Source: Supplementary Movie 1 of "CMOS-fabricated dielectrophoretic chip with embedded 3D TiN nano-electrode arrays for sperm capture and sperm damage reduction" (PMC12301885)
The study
The authors built a CMOS chip with embedded 3D titanium nitride nano-electrode arrays and test how dielectrophoresis (force from a non-uniform electric field) acts on motile boar and bovine sperm, varying waveform and electrode spacing.

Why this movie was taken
It is the representative boar recording. Fresh Landrace boar semen, diluted in low-conductivity dielectrophoresis (DEP) buffer, lies on the chip under a coverslip, seen by metallurgical microscope. Boar sperm are about 50 µm long. No fluorescent marker is described; the red-green grid is probably the chip surface. Title card: electrodes W7+C1 ("capture space" 70 µm), square wave, 3 MHz, 20 Vpp, playback 2X. Single panel; a corner label, "Off" in the first image frame, appears to give the field state. Red dashed lines are unexplained; their spacing fits one 70 µm control unit. Protocol: 30 s without field, 30 s with field, 1 min after; whether all is included is unsure. Scale bar 20 µm.

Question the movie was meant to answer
How do the sperm move with the field off and on, and does anything differ between these states?

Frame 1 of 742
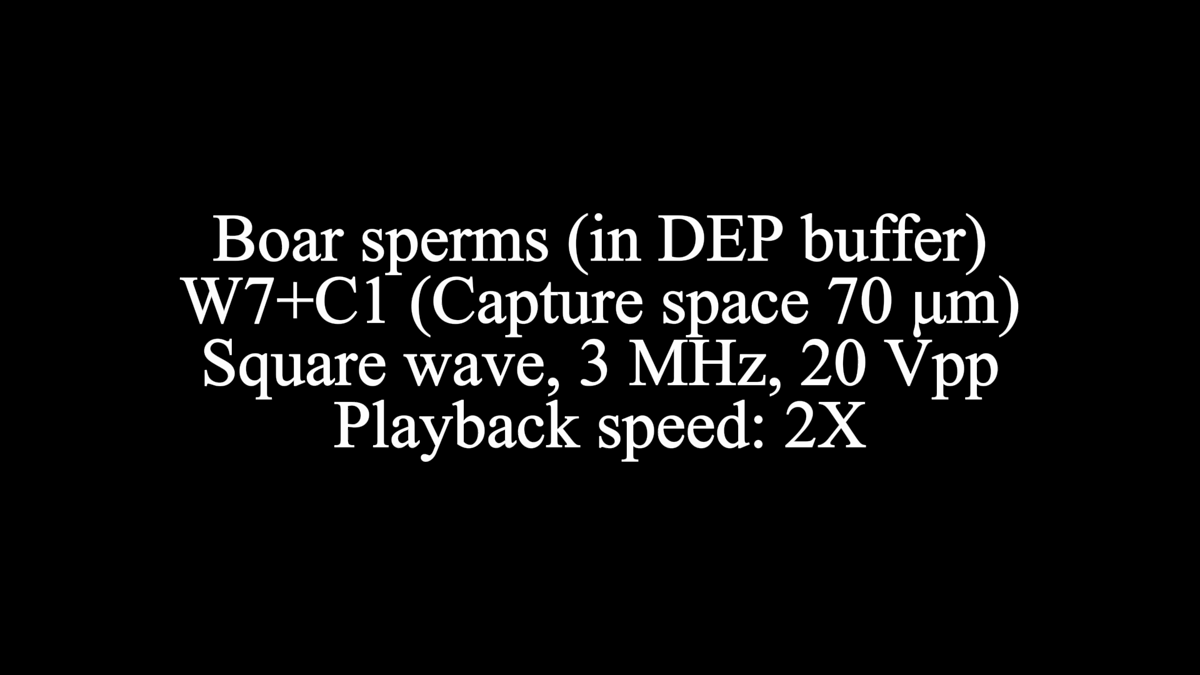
The system is fresh boar sperm swimming in a thin film between a chip and a coverslip. Each cell, about 50 µm long, has a flat head packed with condensed DNA, a midpiece wrapped in mitochondria, and a long flagellum. From other work, dynein motors fuelled by ATP slide the microtubules of the flagellar axoneme past one another, bending the tail and pushing the cell forward; near a surface, mammalian sperm tend to swim along it.

The experiment sets this self-propulsion against dielectrophoresis. An intact plasma membrane insulates the ion-rich cytoplasm at low frequency, but at megahertz frequencies the field generally couples through it. In low-conductivity buffer the cell interior can then polarise more than the medium, so sperm would probably be drawn or turned toward strong-field regions at the electrodes. Whether the 3 MHz, 20 Vpp square wave can hold or steer a beating cell across a 70 µm capture space, longer than one sperm, is the question. Dead or leaky cells could respond differently, and passive drift must be separated from swimming.

This frame is only the title card, giving those settings and 2X playback. No sperm are visible, so their motility, orientation and baseline state remain unknown.

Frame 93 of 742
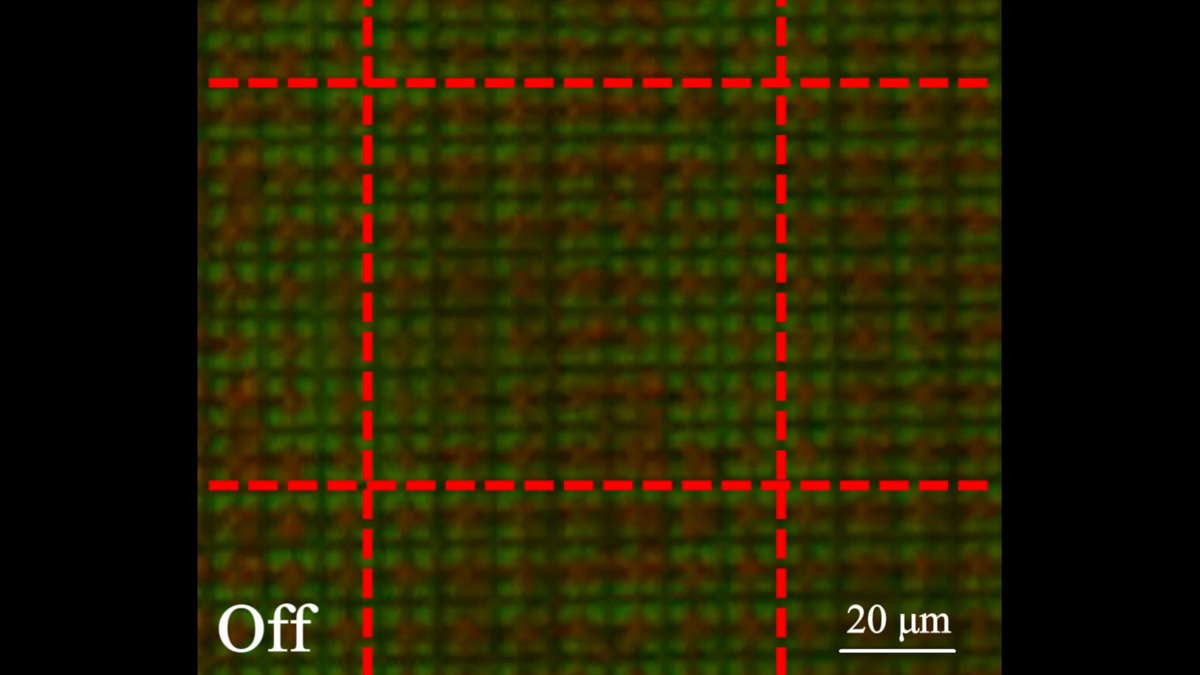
With the field off, no dielectrophoretic force acts on the sperm, so any movement now would come from flagellar beating, drift in the thin fluid film, or contact with the chip and coverslip. This is the baseline against which any pull or turning by the field has to be judged.

No sperm can be identified with confidence in this still. A boar sperm head is about 9 µm long, comparable to the repeats of the chip pattern, and the tail is well under a micrometre wide for most of its length. An unstained, nearly transparent cell could therefore be lost against this surface, or the area may simply be empty or its cells out of focus. The dashed square, about 70 µm across, could hold one fully extended sperm.

Because the only earlier image was the title card, this frame shows no motion, and the cells' motility, speed and orientation remain unknown. Displacement against the fixed grid would be the best way to reveal a swimmer.

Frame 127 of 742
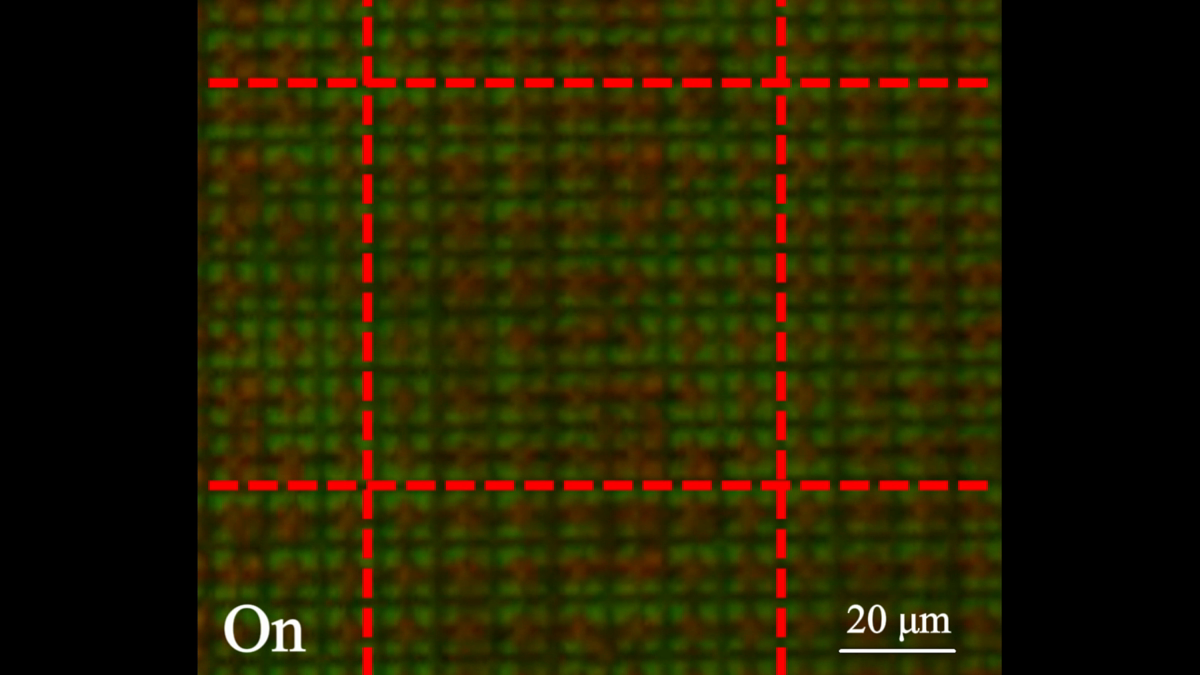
Sperm are already moving through the baseline, before the field label changes to "On" at the end of this interval. Compact dark bodies about 5–9 µm long, the size of a boar sperm head, flash up and fade at changing places: one inside the upper right part of the dashed square, another left of centre, another at the lower boundary. That blinking is what flat, reflective heads would do as they roll or pass through a shallow focal depth. No tail shows, and the stretch is too short and the bodies too intermittent for a reliable speed.

Several sightings fall within roughly 10 µm of each other near the upper right corner, so a cell may linger with no field acting, though more than one cell could be involved. Broader, dimmer patches around the left boundary change slowly and look more like defocused cells or clumps drifting above the chip.

When the field comes on, an intact sperm should polarise within microseconds. Displacement comes later, because a cell this small has almost no inertia and its speed is set by thrust and dielectrophoretic force against viscous drag. No response can be read from the first field-on view.

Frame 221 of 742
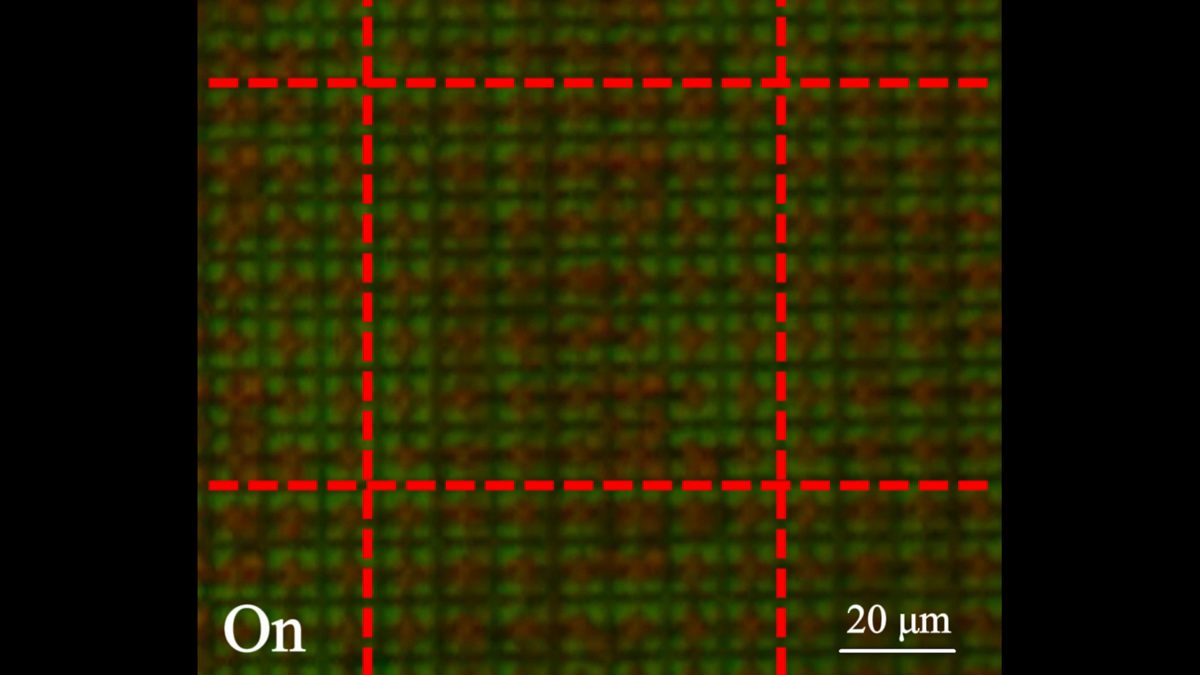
A sperm swims into the dashed square across its left boundary late in this stretch with the field on. It is a compact head-sized body that turns from dark to bright and back as it goes, and it advances about 35 µm in the last 20 or so frames on a slightly wavering path toward the middle. The alternation fits a flat head rolling as the flagellum beats; directed travel with rolling makes swimming more likely than drift.

Its entry shows that this boundary doesn't keep a sperm out under these settings. It doesn't show that the field pulled the cell in: the approach isn't sudden, and a freely swimming sperm would look the same. Earlier, head-sized dark bodies appear briefly below the square and then to its right, so other cells are also moving, without collecting anywhere.

The diffuse patch left of the square drifts slowly outward and fades, unlike the small blinking swimmers, and is probably defocused cells or debris in the film. Dielectrophoretic force generally falls off steeply away from the electrodes, so cells higher in the film would feel little of it.

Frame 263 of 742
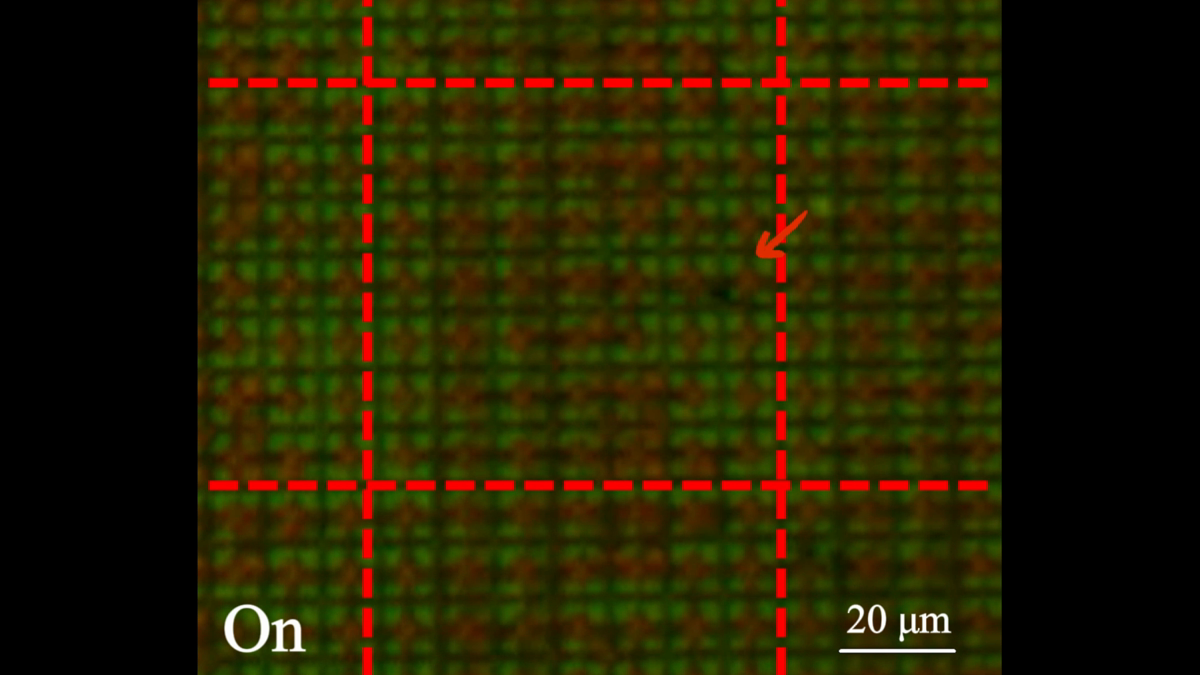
The sperm that entered the square continues across it with the field on, travelling about 40 µm from left of centre to within about 10 µm of the right boundary. Its elongated head, roughly 5–9 µm long, alternates between dark and bright and swings a few micrometres from side to side along the way, which is how a rolling head on a beating flagellum would look. A faint streak behind it in one view could be part of the midpiece or tail. Swimming is now the best explanation.

The authors' arrow appears once the cell nears the right boundary. There the cell's advance largely stops, and its head shifts back and forth by several micrometres instead. Field gradients balancing thrust could do this, but so could contact with the chip or a turn by an asymmetric beat.

A second sperm outside the right boundary travels more than 50 µm alongside the square in about 12 frames, clearly faster than the marked cell. It isn't held, so the field doesn't stop every swimmer in view; it may lie higher above the electrodes.

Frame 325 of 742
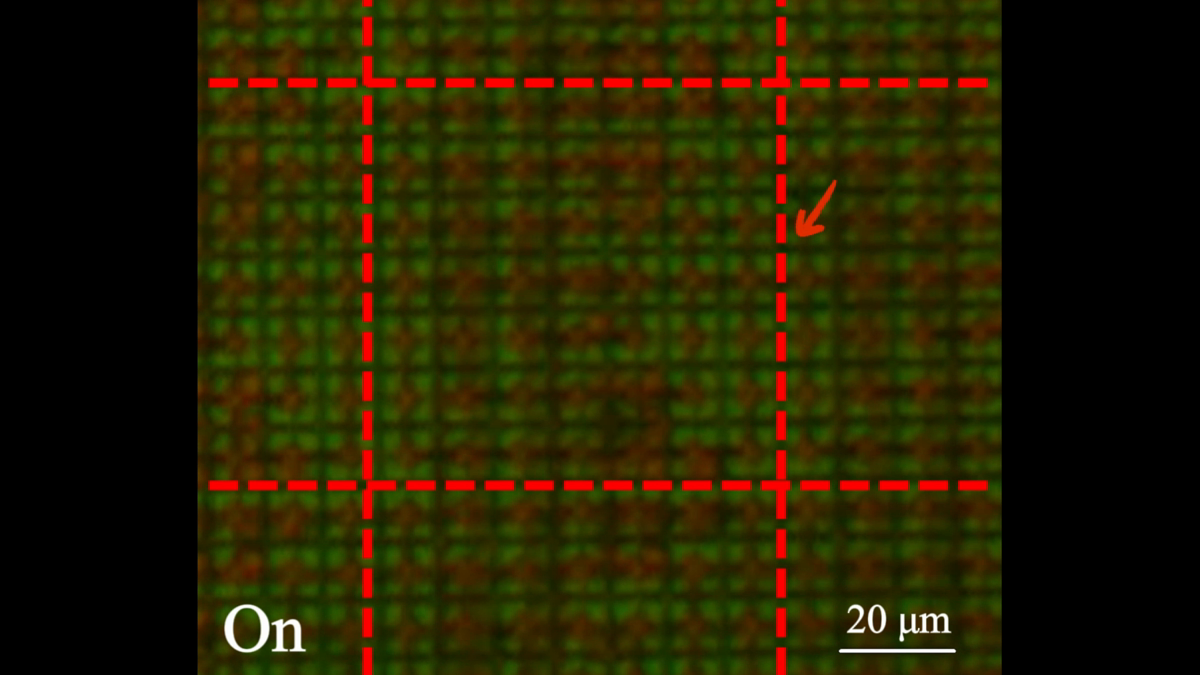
The marked sperm lingers around the square's right boundary with the field on, moving constantly but making little net progress. Its head flashes dark and bright within roughly 20 µm of one place, sits just inside the boundary for several successive views, then shifts outward and hovers at or just beyond it by the end. The authors' arrow follows by stepping outside. The cell is therefore neither pinned nor free-running.

Such hovering is what a dielectrophoretic pull comparable to flagellar thrust would produce. A tight turning path from an asymmetric beat, or brief, loose attachment to the chip, fits equally well; in other work, free mouse sperm that don't roll swim in circles, and some attach loosely to a surface before swimming on (PMC4354980).

Early on, at least one other sperm approaches from outside the right boundary and mixes with the marked one, so identity is uncertain for a while; a single body is followed again later. Other head-sized bodies cross the lower part of the square and keep going, so lingering isn't shared by every cell here.

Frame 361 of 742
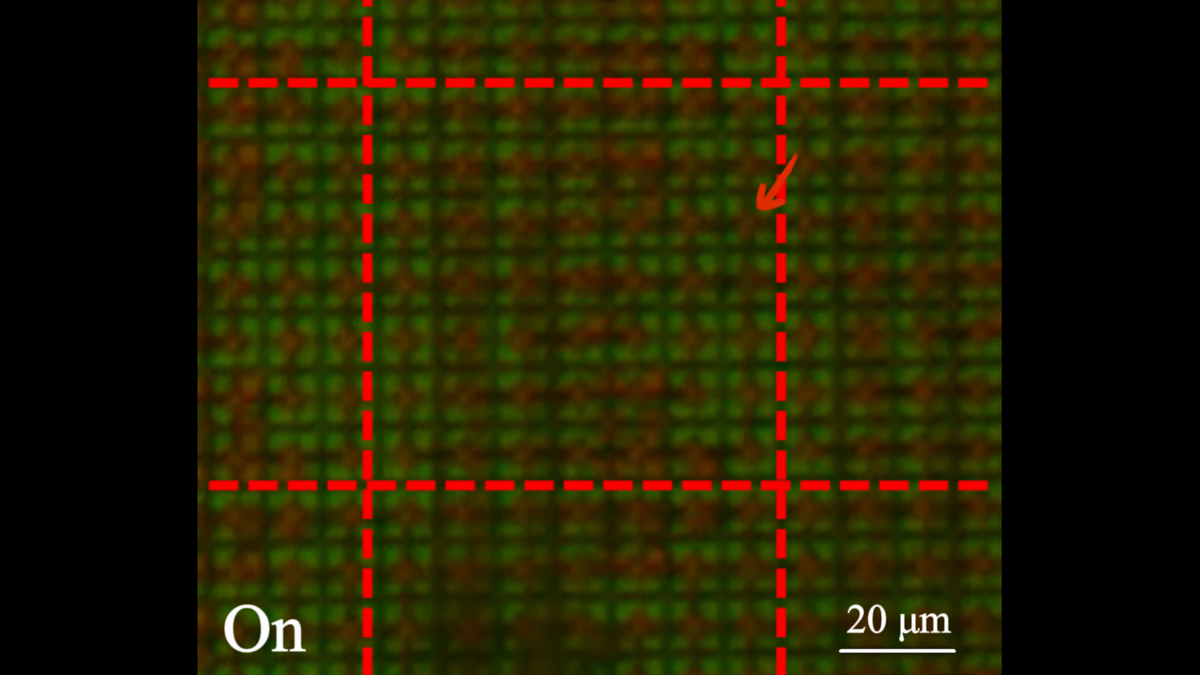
The marked sperm comes back across the right boundary with the field on, then hovers just inside it. Its blinking head sits at or just outside the boundary at first, moves inward by about 10 µm, and then stays within several micrometres of that new place to the end, while the authors' arrow follows it in. Its reversal near the boundary could be a pull toward stronger gradients, but a turn made by the beat, or a surface contact, would look similar.

A second sperm leaves the square across its left boundary over the same stretch. It starts in the upper left part of the square and travels about 50 µm in 22 frames, its head alternating dark and bright like the marked cell's. That sustained, blinking run is good evidence of swimming, and it shows that the field doesn't confine every sperm to the square. The two cells may differ in height above the electrodes, in thrust or in membrane condition, so the marked cell's lingering can't be put down to the field alone.

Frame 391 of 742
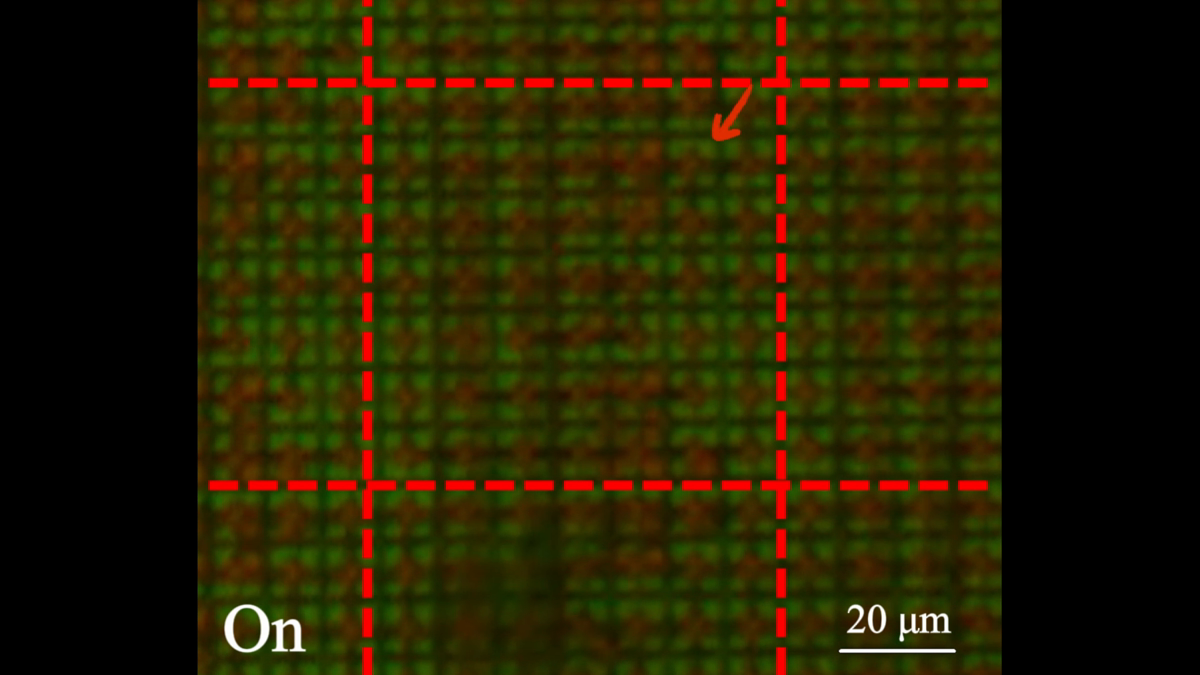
The marked sperm keeps hovering just inside the right boundary with the field on, then works its way toward the upper boundary. Its head is visible in most views, alternating dark and bright and swinging several micrometres from side to side; over the second half it shifts about 15–20 µm along the right side of the square, and the authors' arrow follows at the end. The cell is clearly active and isn't pinned. Its slow net progress under continued rocking could mean thrust partly opposed by a dielectrophoretic pull, a tightly turning path, or sliding contact with the chip.

Just outside the lower boundary, a diffuse dark area roughly 20 µm wide strengthens, and a smaller dark spot beside it edges to the boundary. The diffuse area is broader than one sperm head and doesn't blink, so it could be a defocused clump of cells or debris above the chip. Its slow change looks more like drift or settling than a single swimmer, though field-driven movement isn't excluded.

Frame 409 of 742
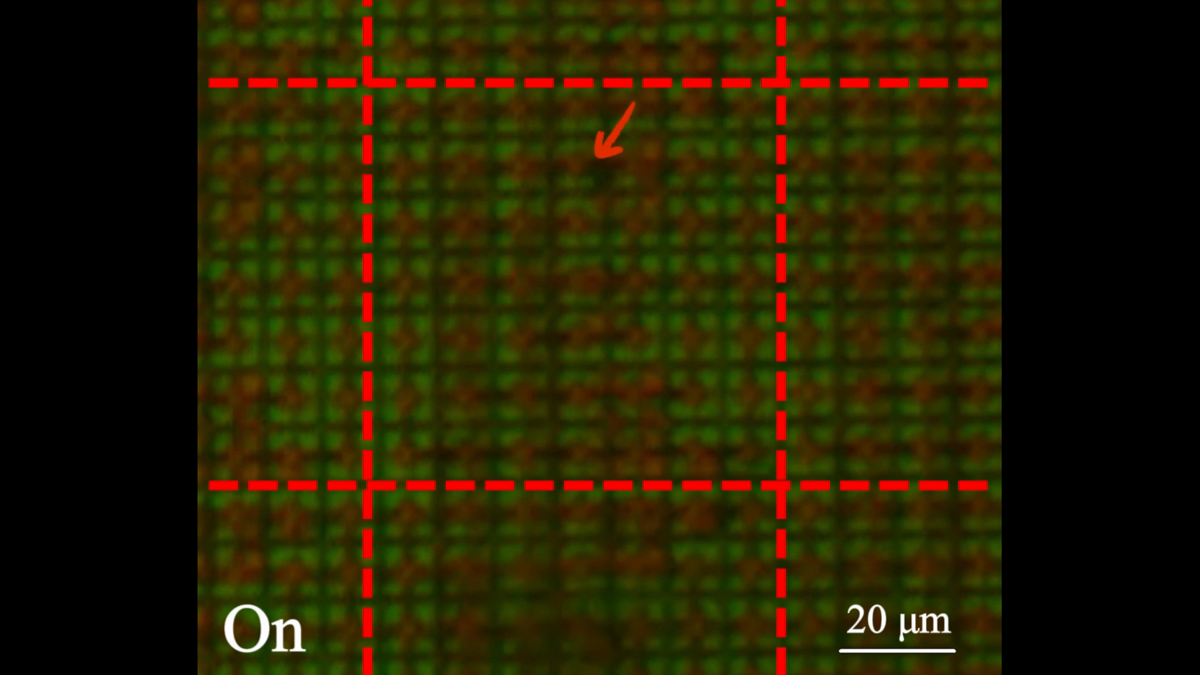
The marked sperm runs away from the right boundary across the upper part of the square with the field on, covering about 25 µm in 18 frames after a long spell of hovering. Its head is seen at successive positions along a fairly direct path, so the field isn't holding it near the boundary, and whatever slowed it there could be overcome or left behind.

Along the way the head darkens, gives way to a bright glint, darkens strongly again, almost vanishes and returns. That alternation is what a flat head rolling as the flagellum beats would produce. The cell's change from hovering to running without any change in the field fits release from a surface contact or a change in beat, as well as escape from a local gradient.

The diffuse dark area below the square fades, and a dim, broader body appears near the lower right corner, probably a cell out of focus. They aren't moving with the marked sperm, which makes one shared flow a poor explanation for its run. Swimming is the simplest explanation; field steering can't be excluded.

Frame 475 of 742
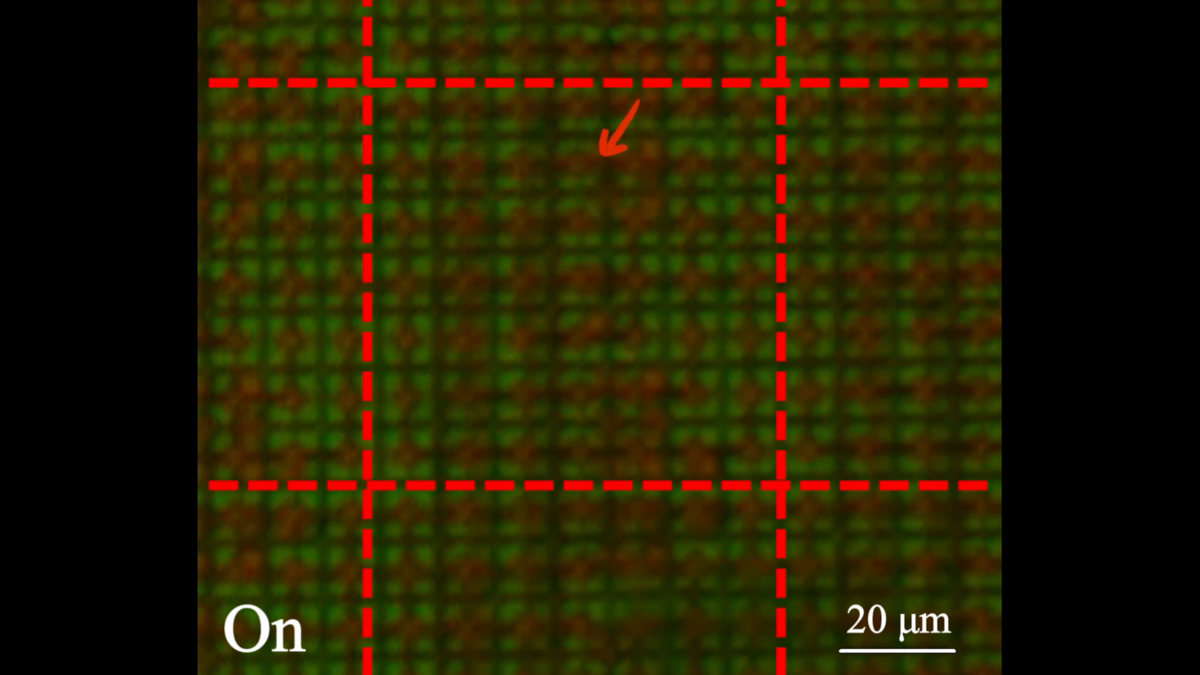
The marked sperm ends its run and lingers in the upper part of the square with the field on. After moving roughly 10 µm farther it wanders over a patch within about 8 µm of one centre for the rest of the interval. Its head keeps switching between dark and bright and swinging from side to side, so the cell is active rather than dead or fixed. The authors' arrow stays put beside it.

This is confinement of a moving cell, and a field gradient near an electrode that nearly offsets thrust could cause it. So could a loose attachment to the chip, or tight circling. It has now lingered at two places inside the same square, with a free run between them under an unchanged field, so a single fixed trap doesn't explain its behaviour.

Another sperm enters at the lower left corner and passes up along the left boundary, covering about 50 µm in 12 frames with its head blinking in the same way. It isn't slowed visibly, so confinement at this moment applies to one cell and not to every swimmer.

